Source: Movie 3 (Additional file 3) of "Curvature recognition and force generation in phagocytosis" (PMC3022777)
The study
The authors give living Dictyostelium discoideum cells (AX2-214 background) live budding yeast as particles. The yeast are a Saccharomyces cerevisiae mutant (TH2-1B, mnn1 mnn2) arrested in budding, so many have two rounded lobes, mother and bud, joined by a concave neck. The authors film how a phagocyte deals with a particle of this shape and where different proteins and lipids go.

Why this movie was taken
It follows the actin label together with the membrane of the phagocytic cup while a cell interacts with budded yeast. Green is PHcrac-GFP, which binds the phosphoinositides PI(3,4,5)P3 and PI(3,4)P2; PIP3 enrichment distinguishes the cup membrane from the surrounding plasma membrane. Red is mRFP-LimEΔ, which labels filamentous actin. Both are laid over greyscale brightfield images, which show the yeast. Single panel, confocal, cells under a thin agarose layer. About 4 s between frames, 171 frames; no clock is printed. Scale bar 10 µm.

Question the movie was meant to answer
How do the phagocytic cup and the two labels behave over time at the different parts of a budded yeast?

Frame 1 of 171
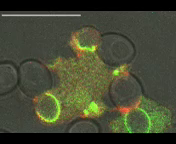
Dictyostelium engulfs a particle by wrapping it in a phagocytic cup. Receptor contact recruits PI3-kinase activity, PIP3 accumulates in the cup membrane, and Arp2/3-driven actin polymerisation pushes the rim forward until it closes. A budded yeast complicates this: the cup must advance over a convex lobe, then meet a concave neck, where it can close, stall or continue over the second lobe. PHcrac-GFP reports PIP3/PI(3,4)P2 in the cup membrane, and LimEΔ reports the filamentous actin behind it.

The system is already active at the start. The central phagocyte is drawn into a star shape by contacts with several yeasts. At its lower left, PHcrac outlines most of one yeast lobe, with actin outside this membrane, so the lobe is deeply enclosed. At the top, PHcrac lines the base of another lobe while actin extends up its flank, as in a cup still advancing. Compact PHcrac-rich patches lie near two other yeasts; these may be nascent cups or ruffles.

The neighbouring cell at lower right surrounds a lobe with PHcrac but has little actin around it. Its actin is instead concentrated where that lobe meets the next one, probably the neck. A single frame cannot show whether that actin is closing, holding or advancing the cup.

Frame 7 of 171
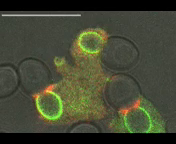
The central phagocyte brings two cups to the necks of budded yeasts within about 24 s. At the lower-left lobe, PHcrac now lines nearly the whole enclosed surface, while actin thins along the flank and builds up where this lobe meets its partner. LimEΔ marks both edges of the neck there, as expected if an actin collar is cut in cross-section. The neighbouring cell keeps the same arrangement without advancing over its second lobe, so actin can persist at a neck while the cup pauses. Whether the collar is constricting is still unclear.

At the top lobe, PHcrac spreads from the base around the whole outline, mostly within about 12 s. The rim has probably swept over the lobe, although a shift in the optical section could exaggerate the speed. Actin now lies mainly toward the adjoining lobe.

The PHcrac patch at the bottom disappears and the one at the right nearly does, so neither became a cup. At the left, a protrusion curls into a small PHcrac-lined ring without a visible yeast, probably a macropinocytic ruffle.

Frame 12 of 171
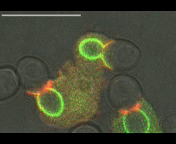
The top cup does not stop at the neck: its rim continues onto the second lobe. Two arms emerge there at about frame 9 and diverge along that lobe's surface, reaching roughly 1.5-2 µm by frame 12. LimEΔ and PHcrac overlap along them, suggesting that actin polymerisation is driving forward a membrane already rich in PIP3. Behind them, actin stays weak around the enclosed lobe while PHcrac remains bright, so the two labels separate as the cup matures.

The lower-left collar behaves differently. Its actin thickens on the cell-body side, and a thin outer arm creeps about 1 µm onto the partner lobe with much less PHcrac. This may be slow advance or a tightening collar. The neighbour's cup stays paused, so necks do not impose one outcome.

The small PHcrac-lined ring opens and retracts without leaving a visible vesicle, so the probable macropinocytic ruffle aborted. The cell also draws back from the yeast on its right.

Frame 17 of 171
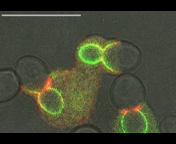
The central phagocyte now extends both cups past the necks, so its lower-left cup is no longer just held there. At the top, the two arms each lengthen by about 1 µm in 20 s and approach the equator of the second lobe. PHcrac lines them from the neck outward while LimEΔ is relatively stronger toward their tips, consistent with actin polymerising at the rim and PIP3-rich membrane remaining behind it.

At the lower left, the outer arm also gains roughly 1 µm and acquires clear PHcrac along its length, with actin still marking its tip. That favours renewed advance over simple collar tightening on this side. The opposite side keeps its thick actin block with little PHcrac, although the adjacent cell margin bulges along the partner lobe. One neck can therefore support unequal progress around its circumference.

The neighbour's cup remains paused with its neck actin intact, so this actin is not itself a sign of imminent closure.

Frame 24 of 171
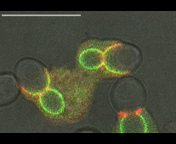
The central phagocyte now advances the lagging side of its lower-left cup, turning a stalled actin block into a moving rim. Between frames 17 and 21 (about 16 s), the thick LimEΔ mass on the cell-body side spreads into a thin sheet against the partner lobe. PHcrac then fills in from the neck, and the arm reaches roughly 2.5 µm by frame 24. This argues against that block being a closing collar. Actin held at the neck was probably redeployed once the membrane engaged the second lobe, and PIP3 accumulated afterwards. The outer arm gains little, with actin still at its tip, so the two sides even out.

The top cup becomes uneven: one arm, beside the neighbouring yeast, gains about 1 µm, while the opposite arm barely moves despite its actin-rich tip. Tip actin alone therefore does not guarantee progress. LimEΔ also strengthens at this neck, though a focal shift could contribute.

The neighbour's cup remains paused.

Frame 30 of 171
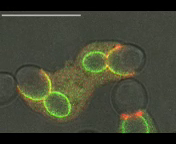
The central phagocyte now makes its clearest progress at the lower-left cup, where both sides advance over the second lobe. Each arm covers roughly 0.5-0.8 µm more of the yeast in about 24 s, and both rims now lie beyond the lobe's widest point. The outer tip hardly moves in the field while the yeast shifts toward the cell body, so the cell is probably pulling the particle in as well as extending its rim. PHcrac fills most of the outer arm where LimEΔ had dominated, leaving actin strongest near the tip. This again fits PIP3 accumulation following the actin front.

The top cup slows. Its arm beside the neighbouring yeast gains only about 0.3 µm, and the opposite arm gains nothing measurable while its LimEΔ thickens into a clump. PHcrac meanwhile falls steeply along that stalled arm, though the arm has not yet shortened. PIP3 loss therefore accompanies the stall before any retreat, and actin builds up where the membrane is losing it, much as in the PHcrac-poor block at the lower-left neck earlier.

PHcrac persists around both enclosed lobes, and the neighbour remains paused with its neck actin intact.

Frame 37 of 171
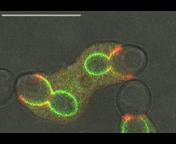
The central phagocyte's two cups now diverge. At the lower left, the cell keeps extending its rim and draws the particle in: each arm covers about 0.5 µm more of the second lobe in 28 s, only a little slower than before, while the enclosed lobe moves about 0.6 µm deeper and the yeast swings toward the cell's long axis. LimEΔ concentrates at the tips and returns to the outer side of the neck behind an arm that has already passed it, so neck actin need not mark the rim or signal a stall.

The top cup loses ground. Its arm beside the neighbouring yeast shortens by roughly 0.6 µm relative to the neck, and the opposite arm by about 0.3 µm. PHcrac fades along both arms but stays bright around the enclosed lobe. LimEΔ remains at both tips and extends back along the opposite arm. PIP3 loss on the second lobe with rim retreat suggests that extension is failing there, although tilt of the yeast could exaggerate the fading.

The neighbour's neck actin weakens on one side late in the interval, without rim advance.

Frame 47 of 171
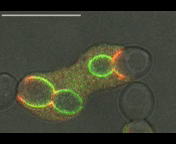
The central phagocyte commits to the lower-left yeast while giving ground on the top one. At the lower left, the cell-body-side arm gains about 1.1 µm in 40 s and the outer arm somewhat less. Both rims are now on the far side of the second lobe, and the gap between them narrows from about 3 µm to under 2 µm. LimEΔ sits on both sides of the neck as well as at the tips during this steady advance, so actin at a neck does not by itself mean that a cup is held there. PHcrac follows along both arms, but dims slightly around the first lobe, perhaps because PIP3 turns over earliest there.

At the top, the arm beside the neighbouring yeast loses over 1 µm, mostly by frame 42. LimEΔ fades at its distal tip and reappears as a clump nearer the neck, suggesting that the front disassembles and actin reassembles behind it. The opposite arm also shortens, but slowly, by about 0.4 µm. Both arms retain strong actin but little PHcrac, so actin can outlast PIP3 in a failing rim.

The neighbour's neck actin is gone by about frame 42 without visible rim advance, and PHcrac around its lobe weakens. Local tilt out of the section could contribute, so neither closure nor release is established.

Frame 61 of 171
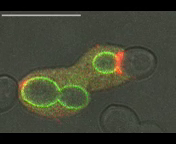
The central phagocyte now closes its cup over the lower-left yeast, ending opposite the neck with both lobes enclosed. The actin-rich tips converge at the far pole by about frames 52-54, and PHcrac fills the remaining gap some 16-20 s later, outlining both lobes by about frame 58. LimEΔ persists as a cap outside that pole while fading from the neck, so actin probably marks the last closure site. Membrane sealing itself is not resolved.

The top cup takes the opposite course. Both of its arms keep shortening together, from about 2.6 µm to about 2 µm from the neck's centre by frame 57. LimEΔ condenses into a dense band nearly 1 µm thick and 3 µm long across the base of the second lobe. PHcrac remains around the enclosed lobe but scarcely enters this band. Actin has thus gathered at the neck region as the rim retreats, perhaps as a collar that could hold or squeeze the yeast; constriction is not shown.

The neighbour has released its yeast: the visible part of the enclosed lobe becomes bare between frames 48 and 49, and by frame 52 the yeast has swung free. Its neck actin was lost about 30 s earlier, so that loss preceded release, not closure.

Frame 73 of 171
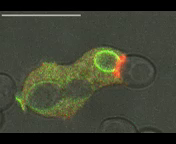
The central phagocyte converts its closed cup into a maturing phagosome by stripping it of PIP3/PI(3,4)P2. LimEΔ at the far pole disperses by about frame 65, consistent with actin disassembly after closure. PHcrac then dims around the first-enclosed, smaller lobe, becoming very weak there by frame 69, while the last-covered larger lobe keeps a faint rim at frame 73. Loss thus roughly follows the order of enclosure, although tilt may exaggerate the smaller lobe's dimming. The phagosome also swings within the cell.

The top cup has been enclosing its lobe for longer, yet its PHcrac stays bright, so bleaching or membrane age alone cannot explain the loss. Sealing probably cuts the phagosome off from PIP3 supply while phosphatases clear it. The actin band at the top neck persists without visible constriction.

PHcrac meanwhile appears at the cell surface: briefly on the upper margin around frame 71, and in a thin protrusion near the neighbouring yeast, perhaps a ruffle or new contact.

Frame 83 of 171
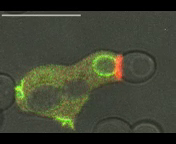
The central phagocyte brings its closed phagosome's PIP3/PI(3,4)P2 down to a trace while starting PIP3 signalling at its surface. PHcrac around the larger lobe reaches near cytoplasmic level by about frame 77, roughly 75 s after the rim became continuous, and stays there to frame 83. Meanwhile, PHcrac brightens at two sites on the plasma membrane, so the loss is local to the phagosome rather than a cell-wide shutdown.

At the lower corner, a small LimEΔ-rich spike appears by frames 74-75, and PHcrac joins and overtakes it from frame 76 as the ruffle grows. Actin again precedes PIP3, as in the advancing cup. Beside the left-hand yeast, the thin protrusion folds into a PHcrac-rich pocket about 1 µm across. It does not wrap the yeast, so it could be a ruffle or an early cup.

At the top neck, the actin band straightens and keeps its roughly 3 µm span. That is about twice the width of the neck seen while this cup was advancing, so the band includes the retracted cup base and its constant span cannot tell holding from constriction. The enclosed lobe retains bright PHcrac, as expected if this cup remains open to the plasma membrane.

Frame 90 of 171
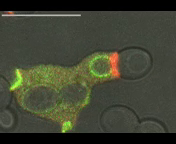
The central phagocyte keeps redirecting PIP3 signalling to its plasma membrane, and the left-hand pocket now opens into a cup-like sheet. The folded membrane unfolds by frame 85, and by frame 87 PHcrac lines a crescent about 2.5 µm across, with LimEΔ overlapping it and its lower tip touching the yeast. Its concave side faces outward with no visible particle inside, so it resembles a macropinocytic cup more than a phagocytic one, although yeast contact may have triggered it. The lower ruffle instead retracts after frame 85 into a compact PHcrac-rich knob.

PHcrac also appears along the cell margin beside the smaller enclosed lobe from frame 86, where plasma and phagosome membranes lie too close to separate. Elsewhere the phagosome keeps only a trace of rim signal.

At the top neck, actin, enclosed lobe and yeast shift together by about 0.5 µm. The actin band moves with the particle, consistent with a firm grip; its span, again roughly 3 µm, covers the cup base as well as the neck and does not report constriction.

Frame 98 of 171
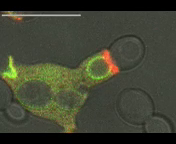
The central phagocyte concentrates PIP3 signalling on its left-hand side, where the outward-facing sheet persists but changes shape. Around frames 93-95 LimEΔ shows up at the sheet's lower edge; by frame 97 PHcrac outlines a sharp notch with a thin upper arm about 2 µm long and a shorter lower arm. Actin growth at the edges probably drives this reshaping. The notch still contains no particle, which again favours a macropinocytic cup or ruffle, and it has not closed.

PHcrac loses its patch beside the smaller enclosed lobe by about frame 92, so that signal lasted only some 25 s. The lower knob spreads, then loses its PHcrac abruptly between frames 96 and 98 as this corner stretches toward the field edge, so part of it may lie out of view. The phagosome keeps only a trace of PHcrac.

At the top, the unenclosed lobe swings by about 1.5 µm while the enclosed one barely moves. The actin band tilts with the neck and stays attached to it throughout this movement, which supports a grip on the particle. Whether the grip tightens cannot be judged from the band's length.

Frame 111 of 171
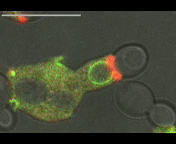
The central phagocyte lets its left-hand sheet collapse and redistributes PIP3 signalling to new surface sites. The notch folds up between frames 102 and 105 into a PHcrac-rich patch that shrinks to a spot under 1 µm by frame 111. The compact spot could be a small closed macropinosome or folded membrane, but no lumen is resolved. A ruffle rises on the upper margin from frame 107, with PHcrac strengthening as it grows. By frame 111 PHcrac also marks the lower edge of a concave margin pressed against the left-hand yeast, perhaps an early cup. The lower extension has retracted.

Around the phagosome, the last trace of PHcrac merges into cytoplasmic signal, while the top lobe's rim stays bright.

The top neck's LimEΔ band turns with the yeast and thickens at both ends by frame 111. The unenclosed lobe also looks smaller and its edge brighter in brightfield, so the yeast has probably tilted and the section may now cut the collar differently. The band's persistence still points to a sustained grip, but neither its length nor its shape shows constriction.

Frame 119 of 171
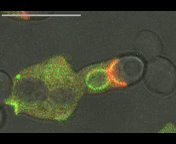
The central phagocyte restarts the top cup, turning the actin band that held the neck for more than 3 min back into an advancing rim. LimEΔ first lengthens into an arm along one flank of the second lobe by about frame 116. By frame 118 the band has opened into a crescent cupping that lobe, with arms about 2 µm long. PHcrac then appears along the crescent's yeast-facing side, while LimEΔ still dominates the longer arm's tip. Actin again leads PIP3, as when the lower-left neck block was redeployed. The yeast is changing its tilt, and a free budded yeast comes to lie against the second lobe in these frames, so a push toward the cell could have helped; renewed PHcrac on the second lobe nevertheless favours real advance. The earlier retreat was therefore a reversible pause, with the neck grip probably keeping the particle available for another attempt.

Elsewhere, the upper ruffle loses PHcrac by frame 118. The PHcrac-rich margin beside the left-hand yeast extends into a branched sheet with a projection touching it, either a ruffle or an early cup.

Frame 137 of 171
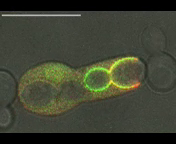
The central phagocyte drives its restarted top cup past the second lobe's equator, regaining and exceeding the ground lost earlier. Over about 72 s each arm gains roughly 2 µm; both pass the widest point by about frames 122-128, and a gap near 3 µm is left. LimEΔ marks both tips, while PHcrac fills in from the neck and strengthens behind them, again as if PIP3 follows the actin front. The first lobe keeps bright PHcrac with little actin, consistent with membrane still continuous with an open cup.

The dense actin at the neck disperses as the arms grow, so it was probably reused at the rim or disassembled once the cup moved on. From about frame 131 the membrane visibly follows the concave neck, about 1.2 µm across, although levelling of the yeast may contribute to the sharper outline.

The PHcrac-rich sheet beside the left-hand yeast shrinks and disappears by about frame 131 without engulfment. The cell body rounds up and shifts about 1 µm toward the top cup, perhaps concentrating membrane and actin resources there.

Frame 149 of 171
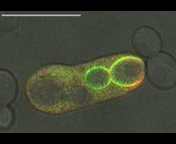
The central phagocyte brings the top cup close to closure over the second lobe. The yeast hardly moves in this interval, so the rim advances by its own extension rather than by pulling the particle in. Over about 48 s the gap between the arms falls steadily from roughly 3 µm to a little under 2 µm, and LimEΔ at the far pole is only just rising at the end. LimEΔ stays heaviest on the lower arm, outside the membrane. PHcrac follows along both flanks but is nearly absent from the pole, so PIP3 again trails the actin front. The cup is still open in this section.

PHcrac dims modestly around the first lobe while staying strong on the second, as before closure at the lower-left cup, perhaps through earlier PIP3 turnover; bleaching may contribute.

The opposite end of the cell withdraws about 1 µm from the left-hand yeast, carrying the older phagosome with it. The waist fills in, probably shifting cytoplasm toward the closing cup.

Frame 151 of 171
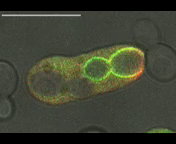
The central phagocyte is still drawing the top cup's rim together over the far pole. In these 8 s the gap between the two LimEΔ-rich fronts falls from a little under 2 µm to about 1.2 µm and LimEΔ at the pole nearly doubles, while PHcrac there stays weak, so the actin front is nearly across before PIP3 follows. Sealing remains unproven. Along the lower flank, LimEΔ thins and PHcrac becomes the dominant signal, leaving actin concentrated at the corner next to the pole. The actin network is probably disassembling behind the rim while PIP3-rich membrane persists, with polymerisation confined to the last part to close. The upper flank keeps more overlap of the two labels, so this maturation is uneven around the lobe.

PHcrac stays continuous around both lobes and through the neck, with no sign of the clearance seen in the older phagosome. The cell's far end draws in slightly; the larger upward displacement is shared by the surrounding yeasts, so it is a field shift, not migration.

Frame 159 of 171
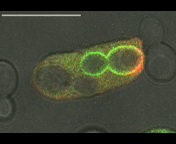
The central phagocyte now appears to finish the top cup, with both lobes enclosed and an actin cap over the far pole, as at the lower-left closure. LimEΔ at the lower corner thickens from about frame 154 and spreads across the pole. PHcrac extends around from the upper flank, so the once-weak pole carries both labels by frames 158-159. PIP3 again follows actin into the last-covered membrane, but a small opening outside this section cannot be excluded. The enclosed yeast also shifts about 0.3 µm inward, probably because cortex and cytoplasm are building up outside the pole.

PHcrac stays bright around the first lobe and neck, so clearance has not begun. If sealing triggers it, closure is either very recent or incomplete.

Beside the sealing site, a LimEΔ-rich corner about 1 µm across protrudes toward the neighbouring yeast by frame 158, with little PHcrac; it could be a new ruffle or contact. The cell's opposite end draws in by about 0.7 µm, carrying the older phagosome.

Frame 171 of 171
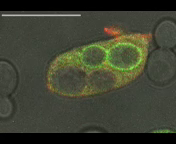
The central phagocyte finishes its second uptake: the top phagosome now behaves as a sealed one, closed at the far pole with both lobes together and not cut at the neck. The LimEΔ cap thins after about frame 163 and is largely gone by frames 168-169, leaving continuous PHcrac around the pole. Cytoplasm about 0.6-0.7 µm thick then separates that pole from the cell margin. PHcrac declines around the first-enclosed lobe from about frame 162, losing some 40% of its excess over cytoplasm by frame 171, and around the last-covered lobe only from about frame 168. This repeats the older phagosome's sequence; tilt, suggested by the changing neck outline, may contribute. It supports closure near frames 158-163, with phosphatases probably beginning to clear PIP3.

Actin polymerisation shifts to the surface. Thin LimEΔ-rich projections reach toward the neighbouring yeast by frames 163-165, then shorten as that yeast swings, without forming a cup. Another, between 2 and 3 µm long by frame 171, rises from the upper margin with little PHcrac, so actin-driven protrusion need not carry detectable PIP3. The cell's opposite end draws in by about 1.5 µm, bringing the PHcrac-negative older phagosome alongside the new one.

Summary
*Dictyostelium* takes up yeast by advancing an actin-driven membrane cup whose apparent closure precedes PIP3/PI(3,4)P2 loss. The central phagocyte began with two budded yeasts, each with one lobe being enclosed. By about 45-65 s both cups had passed the necks. The lower-left cup, despite an uneven pause at the neck, continued and appeared closed at the far pole by about 3.8 min. Its PHcrac then fell to near cytoplasmic level by about 5 min. The top cup lost PHcrac from its arms, retreated from about 2 to 3.8 min and held its yeast with a dense LimEΔ band at the neck region for more than 3 min. It restarted near 7.7 min, passed the second lobe's equator by about 8.3 min and probably closed around 10.5-10.8 min, with PHcrac starting to dim by the end. A neighbouring cell paused at a neck, lost its neck actin by about 2.7 min and let go of its yeast by about 3.2 min. No yeast was seen to be severed.

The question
The movie answers this clearly for label order and partly for cup mechanics. On advancing rims, LimEΔ leads and PHcrac fills in behind (frames 17-30, 119-149); at both far poles PHcrac follows LimEΔ by about 20 s (frames 52-56, 154-159). On the failing rim the labels separate the other way: PHcrac fades first and LimEΔ persists (frames 22-47). Around enclosed lobes, PHcrac persists while actin thins, until the apparent closures (frames 58, 158-163). PHcrac then fades, first around the first-enclosed lobe (frames 61-77, 162-171). The neck is a decision point where the cup may continue, restart or release (frames 24, 119, 48-49), but neck actin is not specific to one outcome: it accompanies pause, retreat and holding, and also flanks the neck during steady advance (frames 33-52). The dense band's 3 µm length exceeds the neck's width, so it does not report constriction, and membrane sealing is not resolved.

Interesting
1. A retreated cup can restart. PHcrac left the arms before or as they shortened but stayed on the first lobe through the stall (frames 61-116), so retained PIP3 and grip may preserve a second attempt. The restart is well supported, the mechanism a guess; a free yeast lying against the second lobe at that moment may have helped. Test: inhibit PI3-kinase or Arp2/3 acutely during stalls and score restart against release.

2. PIP3 clearance probably depends on sealing. The closed phagosome lost PHcrac within about 75 s while the longer-established open cup kept it, and the second phagosome began to dim soon after its own closure. A companion movie with the same labels (Movie 2) agrees: an enclosed lobe kept PHcrac for about 6 min while held at the neck, then lost most of it within about a minute of being severed. Fairly sure of the link, not of its cause. Test: combine volumetric imaging with an extracellular dye to time sealing. PHcrac cannot separate PIP3 from PI(3,4)P2, into which PIP3 is quickly converted on new macropinosomes [PMC8980073], so use lipid-specific reporters when comparing phosphatase mutants.

3. Losing neck actin precedes release. The neighbour lost its neck actin about 30 s before letting go, whereas the central cell kept its band and its yeast. In a companion movie (Movie 8), myosin IB and the Arp2/3 complex likewise disappear from the neck before the particle leaves. This suggests a mechanical grip, but the order alone does not prove one. Test: pull yeasts with optical tweezers before and after latrunculin, tracking LimEΔ.

